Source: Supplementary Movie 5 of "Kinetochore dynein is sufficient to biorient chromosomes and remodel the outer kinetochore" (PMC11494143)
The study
In the one-cell C. elegans embryo, the authors remove the main microtubule-directed activities from mitotic chromosomes (the kinetochore dynein module, the Ndc80 module and the chromokinesin KLP-19), then compare embryos that keep only one of them with controls and with embryos lacking all three.

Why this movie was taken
It shows the state in which only the kinetochore dynein module is left. The embryo was depleted of NDC-80 and KLP-19 by RNAi and carries an RNAi-resistant NDC-80 transgene whose microtubule-docking domain is mutated (CHmut), which limits the effect on overall kinetochore structure. GFP::H2b marks chromosomes and GFP::γ-tubulin marks spindle poles; both appear in the same single greyscale channel. Single panel, with the two poles lying left and right. Each frame is a maximum projection of 5 planes 1.5 µm apart, from a spinning-disk confocal. The methods give one stack every 3 s; playback is 18 times real time. No clock or scale bar is visible in the frames supplied.

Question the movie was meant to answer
With only this module present, how are chromosomes positioned and angled relative to the pole-to-pole axis, and how does this change over time?

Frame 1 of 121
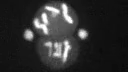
This is a one-cell C. elegans embryo in late prophase, with the maternal and paternal pronuclei pressed together and a centrosome at each side of their junction. GFP::H2b shows rod-like, condensed chromosomes within each pronucleus, and GFP::γ-tubulin marks the two centrosomes that will become the spindle poles.

Worm chromosomes are holocentric: each sister chromatid builds a kinetochore along its length. Normally, once the nuclear envelopes become permeable, kinetochore dynein captures microtubules and moves toward their minus ends at the poles, Ndc80 couples kinetochores to microtubule ends, and KLP-19 is thought to push chromosomes away from the poles. Together they bring chromosomes to the equator with sisters facing opposite poles, so the rods lie across the spindle axis. Here Ndc80 docking and KLP-19 are disabled, testing what dynein can do alone.

The nuclei still hold a haze of unincorporated GFP::H2b above the cytoplasmic level, so their envelopes remain largely a barrier and spindle microtubules have probably had little access to the chromosomes. Accordingly, the chromosomes are scattered, some near the nuclear edge, at mixed angles; several already lie roughly across the axis. That is the pre-attachment baseline, so a crosswise rod alone is not evidence of dynein action.

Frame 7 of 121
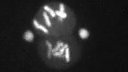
The nuclear envelopes are probably starting to lose their barrier function. Over these 18 s the haze of unincorporated GFP::H2b fades in both pronuclei but stays above the cytoplasmic level with a round outline, so histone seems to be leaking out of nuclei that are still largely intact. Photobleaching could add to the fading.

The chromosomes shift and pivot without a shared direction. In the upper pronucleus, the bent chromosome nearest the left pole straightens, and the chromosome material nearest the right pole folds inward, away from that pole, into a compact cluster. In the other pronucleus the outermost rod swings through the crosswise angle and its neighbours crowd together. No chromosome makes a clear run to a pole, as expected if dynein has not yet engaged many microtubules. Continuing condensation, or forces passed through the envelope, could explain these movements as well as first microtubule contacts. The poles stay almost the same distance apart.

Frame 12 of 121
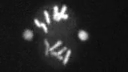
The pronuclear envelopes are becoming leakier, and microtubules may now be reaching the chromosomes. Over these 15 s the unincorporated GFP::H2b drains further and the nuclear outlines blur, while the poles dim much less, so photobleaching alone is unlikely to explain the loss. Some haze remains, so mixing with the cytoplasm is incomplete.

In the upper pronucleus, one oblique rod turns steadily until it lies across the spindle axis, moving inward to join the cluster beside it. The chromosome nearest the left pole kinks: its inner half swings more crosswise while its outer half stays oblique. Dynein pulling on part of a holocentric kinetochore could do this, though two chromosomes lying end to end would look similar. In the lower pronucleus the tangle opens into distinct rods, several still strongly oblique, and the outermost rod tilts past crosswise. Orientation is therefore not yet coordinated, and no chromosome runs to a pole. Pole separation is essentially unchanged.

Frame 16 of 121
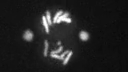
The chromosomes nearest the left pole turn crosswise, probably as microtubules contact more of their kinetochores, though the remaining haze suggests the envelopes have not fully cleared. In the upper pronucleus, the kinked chromosome straightens over 12 s and becomes nearly perpendicular to the spindle axis. It stays the length of one long rod, so it was probably a single bent chromosome rather than two end to end. Its inner end barely moves while its outer end swings away from the left pole, so simple dynein pulling of that end toward the nearer pole cannot explain the turn; pull from the opposite pole, or inward collapse of the nucleus, could. The leftmost chromosome of the lower pronucleus also straightens crosswise.

On the right side, order is not improving. The upper cluster leans over, with one end reaching toward the right pole, and the lower outermost rod tilts further. Another lower rod swings nearly parallel to the axis, then bends back. Pole separation hardly changes.

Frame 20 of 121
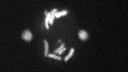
The upper pronucleus's chromosomes are gathering toward the middle of the forming spindle, but the force doing it does not yet set their angle. Over 12 s the set narrows along the pole-to-pole axis from both sides, and one oblique rod joins the crosswise pair near the left pole. The chromosome material that had leaned toward the right pole holds for about 6 s, then swings away in the next 6 s and lies almost along the axis. That abrupt swing fits microtubule force on part of a kinetochore, probably through dynein, though crowding or envelope collapse could also pivot it. The earlier lean toward the right pole was therefore not the start of a run to it.

The lower set does not narrow. Its tangle resolves into two parallel oblique rods and one nearly along the axis, while the outermost rod bends, its inner end edging toward the right pole, as local dynein pulling might produce. Histone haze fades further; pole separation holds.

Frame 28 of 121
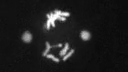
The kinetochores now appear to be under uneven local force, but the chromosomes neither gather on an equator nor turn into a common crosswise alignment. Over 24 s, the lower chromosome nearest the left pole bends from a crosswise rod into an elbow pointing toward the spindle interior. The bend begins before a thin strand appears, linking the elbow to a small histone-bright body. The strand may be stretched or entangled chromatin pulling on the rod, or a chromosome mostly outside the imaged planes. Dynein pulling both ends toward the left pole would give the same bend.

Two lower rods briefly splay apart, then realign closer to crosswise as they shift toward the right pole; the outermost straightens but stays oblique. In the upper set, the material lying along the axis resolves into two rods directed toward the right pole, beside splayed, more crosswise neighbours.

The poles separate gradually by about 4%, perhaps because the chromosomes offer little resistance to outward pulling. Both sets still flank an empty central spindle region.

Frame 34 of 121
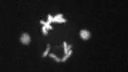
The upper pronucleus's chromosomes are being drawn in toward the pole-to-pole axis, but not clearly sorted to opposite poles. Within about 6 s the left part rearranges into an X and one arm juts toward the left pole, as local dynein pulling might produce; it then holds instead of running in. The right part drops toward the axis and its rods fan out. It ends nearer the right pole only because of that drop, since along the axis its leading tip shifts slightly away from that pole. Inward collapse of the set is therefore a better explanation than dynein hauling it poleward, and the companion embryo lacking all three modules shows that chromosomes close in on the axis without kinetochore dynein too.

The lower set hardly moves inward. One of its paired right-hand rods swings crosswise in about 9 s while its neighbours stay oblique. The strand and small body fade without a visible snap, and the elbow straightens as its inner end dims, which favours a chromosome leaving the imaged planes over breaking chromatin. The poles separate by only about 2%, and no plate forms.

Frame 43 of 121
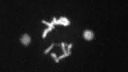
Kinetochore dynein now seems to be pulling parts of the upper pronucleus's chromosomes toward opposite poles. For about 15 s the hooked lower arm of the left clump changes little; over the next 12 s it unfolds into a long bent strand, its free end about 10% nearer the left pole while its rear moves the other way. The opposing pull may come from neighbours, since the right clump keeps pace with its receding pole, and rounds up. The strand could be two chromosomes end to end.

The lower set closes in on the axis by roughly a tenth, about as much as the upper set, but does not follow the right pole. Its left rod bends, straightens crosswise, then swings oblique within 6 s, so crosswise angles are not stably held. The faint strand reappears, lying along the axis. With five clear rods it would complete the haploid six, which further favours a chromosome mostly outside the imaged planes. The poles separate by about 5%. The companion control's spindle lengthens at a similar pace while gathering its plate, so this need not mean that the chromosomes are weakly attached.

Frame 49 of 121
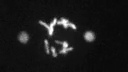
Kinetochore dynein seems to be repeatedly gaining and losing hold of individual chromosomes. In the upper set, the arm that had reached toward the left pole swings crosswise over about 9 s, reaches out again, then draws back within 3 s, so its earlier advance was not a sustained run. Its neighbours let go too: a gap opens and the right clump unfolds, one rod extending toward the right pole until its tip is over a quarter nearer. That fits dynein pulling one end, though release from the clump could contribute.

The lower set closes in on the axis faster than before. Its left rod turns crosswise within 6 s and this time stays nearly so for 12 s; another rod detaches and swings close to crosswise. Dynein pulling opposite sister faces toward opposite poles could hold such angles, but others remain oblique or along the axis. The poles separate by another 5% or so, a pace also seen in the companion control at this stage, so it says little about how well these chromosomes are attached.

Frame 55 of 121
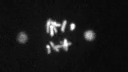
Kinetochore dynein now seems to be turning more chromosomes crosswise, probably by pulling their opposite sister faces toward opposite poles, without giving them a common position. In the upper set, the other arm, which still reached toward the left pole, retreats slowly for 9 s, then folds in within 3 s to become a crosswise rod. The right clump separates into a crosswise rod and a body nearer the right pole. That body's tip withdraws for 9 s, then largely regains its lost ground, again suggesting hold lost and regained. Its compact, bright form may be a rod seen end-on, which would also be perpendicular to the axis.

In the lower set, the two left rods appear to pass one another within about 12 s: the shorter moves toward the left pole, the longer away, then tilts oblique. So neighbours experience different net forces, though they may cross at different depths. Other rods still lie along the axis, and no plate forms. Pole separation slows to about 2%, too brief a change to assign to the chromosomes.

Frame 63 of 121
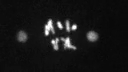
Kinetochore dynein now seems able to turn some chromosomes crosswise, but not to bring them to a shared equator. In the upper set, the separate rod tilts within 3 s, returns crosswise within 6 s and stays so for about 15 s while shifting toward the right pole. Balanced pulling on opposite sister faces could hold that angle yet leave position free. Unbalanced pulling is also possible: in the companion dynein-only embryo with labelled dynein, both faces of an oblique chromosome carry dynein, one face loses it as the rod becomes crosswise, and the rod then drifts back toward the side that keeps it. Dynein is not labelled here. A short rod leaves the left clump and steepens, while the clump's outer rod swings its inner end toward the left pole. The compact body jumps toward the right pole within 3 s, then stalls, still compact, as an end-on rod would be.

In the lower set, the rod along the axis pulls free of its left neighbours and slides toward the right pole within about 9 s, as one-sided dynein pulling would produce. The short left rod reverses inward, and its partner snaps crosswise within 3 s. The poles separate by another 4%.

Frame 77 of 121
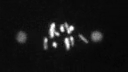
Kinetochore dynein now appears to hold most chromosomes crosswise while leaving them scattered along the spindle. The lower rod nearest the left pole separates from its partner by 15 s, swings through crosswise, and ends nearly perpendicular. Its partner progressively shortens into a bright compact body over about 27 s, as a rod turning end-on would, supporting that reading of the upper compact body. End-on rods are perpendicular to the axis too, so crosswise alignment is more widespread than the rod shapes suggest.

In the lower right group, one rod extends toward the right pole, then draws back and probably turns crosswise. Another, probably the one that lay along the axis, passes its neighbours and ends isolated and oblique beside the pole, as expected if one-sided dynein pulling prevails. The upper set instead narrows toward mid-spindle: its compact body retreats from the right pole and the outer left rod returns to its neighbours.

The poles separate steadily by about 7%, so even widespread crosswise alignment does not visibly restrain them.

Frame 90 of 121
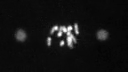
A chromosome beside a pole can return to its neighbours with kinetochore dynein as the only module meant to be active, though still no plate forms. The isolated oblique rod barely moves for about 30 s while the right pole recedes from it. It then slides inward within the last 9 s, and probably is the rod now lying against the lower right pair. Dynein capturing microtubules from the far pole could pull it back, though residual KLP-19 could too. The one-sided pull I inferred earlier was therefore temporary.

The upper left rods splay into a zigzag, then within 6 s become parallel crosswise rods. They keep that angle for about 15 s before the leftmost tilts and bends, so alignment is dynamic. The lower compact body moves to the spindle midpoint over about 15 s and stays nearby, while its left neighbour stays off-centre. Lying in mid-spindle need not require dynein, because most chromosomes of the companion embryo lacking all three modules also remain between the poles rather than at them.

The poles separate steadily by another 9%, well beyond the length at which the companion control's spindle pauses with its plate, so these chromosomes offer little restraint.

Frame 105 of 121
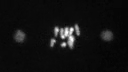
With kinetochore dynein alone, nearly all chromosomes now sit crosswise but spread side by side, so orientation has become far more uniform than position. In the upper set, the leftmost rod straightens within 9 s and stays crosswise. The second rod from the right remains oblique past 21 s, then turns gradually to join its neighbours. The companion embryo that lacks all three modules ends with its chromosomes lying along the spindle instead, so this turning probably depends on kinetochore dynein. Whether dynein still pulls once a rod is crosswise cannot be read here. The lower left rod drifts modestly toward mid-spindle while its tip hooks, and the compact body stays near the midpoint.

The exception is a rod in the lower right group, which folds in, reaches toward the right pole by about 21 s, shortens, reaches out again and folds in by 45 s, as expected if hold is intermittent.

The poles separate steadily by another 7%, and the spindle rocks about 4° one way, then the other, with the chromosomes rotating along with it. In wild-type embryos, cortical dynein drives such rocking around anaphase onset, so the cell cycle is probably advancing without a tight plate. No sister separation is visible yet.

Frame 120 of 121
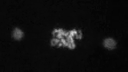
The embryo has entered anaphase: sister chromatids lose cohesion, presumably through separase, although the chromosomes never formed a plate. Rods stay solid for about 15 s; by 24 s the isolated upper rod nearest the right pole and the lower left rod have widened into hollow ovals, and the others open over the next 20 s or so. Such near-synchrony fits a cell-wide signal. It comes late: about 300 s after the nuclear histone haze had half drained, against about 190 s in the companion control, so spindle-checkpoint signalling from poorly attached kinetochores may have delayed it.

The isolated rod opens mainly along the spindle axis into two crosswise strands, supporting the idea that dynein had turned its sisters to face opposite poles. Its middle parts before its ends, perhaps because the ends stay entangled. Not every angle was held: an upper rod tilts just beforehand, and the compact body elongates along the axis within 6 s, so it may not have been purely end-on.

The poles separate by another 5%, and rocking grows, swinging about 15° within 18 s. The chromatin turns with the spindle almost degree for degree, as it also does without any of the three modules, so this need not involve kinetochores. Without Ndc80 docking, though, the chromatids are not drawn apart with the poles, and no two sets have formed yet.

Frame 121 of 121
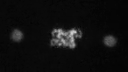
The sisters remain in early anaphase, loosened from one another but not carried apart. Over these last 3 s, the two strands of the isolated upper chromosome stay close together, with perhaps a slight notch where their lower ends were joined, though that is barely beyond frame-to-frame flicker. Elsewhere the split chromatids look more granular and overlap too much to pair up. The spindle axis rocks back by another 2 to 3° and the chromatin mass turns with it, so it moves with the spindle body. The poles separate by no more than about 1% and the mass keeps its length along the axis, but 3 s is too short to judge coupling from that.

The movie ends before showing whether two chromatid sets form. Taken together, it suggests that kinetochore dynein can gradually turn most chromosomes crosswise, but cannot gather them into a tight plate. The companion embryo lacking all three modules supports a role for dynein in the turning, since its chromosomes end along the spindle axis. They also stay mostly between the poles, so remaining in mid-spindle does not by itself report dynein.

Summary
Worm chromosomes are holocentric, with a kinetochore along each sister. Here kinetochore dynein, which walks toward microtubule minus ends at the poles, is the only module meant to act on them. At 0 s, condensed chromosomes lay at mixed angles in two nearly intact pronuclei. By about 57 s nuclear GFP::H2b had largely drained, so microtubules probably had access. Until about 150 s, chromosomes bent, swung, reached toward either pole and fell back, as expected if dynein gained and lost hold of parts of kinetochores. Both sets moved in toward the pole-to-pole axis throughout, as they also do without any of the three modules. From about 165 s, rods increasingly turned crosswise, probably because dynein pulled opposite sister faces toward opposite poles; by 312 s nearly all were crosswise, but side by side. One rod lay beside the right pole from about 216 s to 258 s and had returned by 267 s. Sisters opened from about 336 s, roughly 110 s later relative to histone loss than in the companion control, without two chromatid sets forming by 360 s. The poles ended about 70% farther apart, with no pause; the control's paused at about 28% until anaphase.

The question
With only this module, chromosomes stay spread along the middle of the spindle and form no plate, while their angles become mostly perpendicular to the pole-to-pole axis. The change is not steady: about half of the rod signal is already crosswise at the start, it falls to about 30% around 84 to 120 s, then rises to about 70% by 276 to 312 s. Frames 20 and 49 show mixed angles, frame 77 widespread crosswise rods with one oblique straggler, and frame 105 near-uniform crosswise alignment. In frame 120, one chromosome opens along the axis into two crosswise strands, support for sisters facing opposite poles. In the companion embryo lacking all three modules, about 80% of the rod signal ends along the axis, so kinetochore dynein probably causes the turning; a control embryo forms a tight crosswise plate. These are single embryos, depth is projected and residual activity is possible.

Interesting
Chromosome recovery: a rod stayed beside the right pole for roughly 42 s, then slid inward within about 9 s. Dynein may capture microtubules from the far pole and correct a one-sided attachment. Moderately sure of the movement, less of its cause; image labelled microtubules and one marked chromosome, then remove kinetochore dynein as well.

Hold or release: in the companion dynein-only embryo with labelled dynein, both sister faces carry it while the chromosome is oblique, one face loses it as the rod becomes crosswise, and the other later does too. Crosswise angles here may therefore outlast dynein's pull. Clear for one chromosome; follow dynein and angle together on many.

Weak axial coupling: the chromosomes span about the same length along the axis in frames 20 and 121, although the poles move much farther apart, with a temporary spread between as rods reached outward. Yet chromatin rotates with the rocking spindle almost degree for degree, as it also does without the three modules. Chromosomes thus seem carried by the spindle body but weakly tied to the poles; reduce cortical pulling and see whether spread changes.

Middle-first opening: the isolated chromosome's sisters part in the middle while their ends stay together. Entanglement or cohesin may persist at the ends, or pulling may be uneven. Seen clearly in one chromosome, so tentative; image cohesin at higher resolution, and inhibit topoisomerase II acutely at anaphase onset.

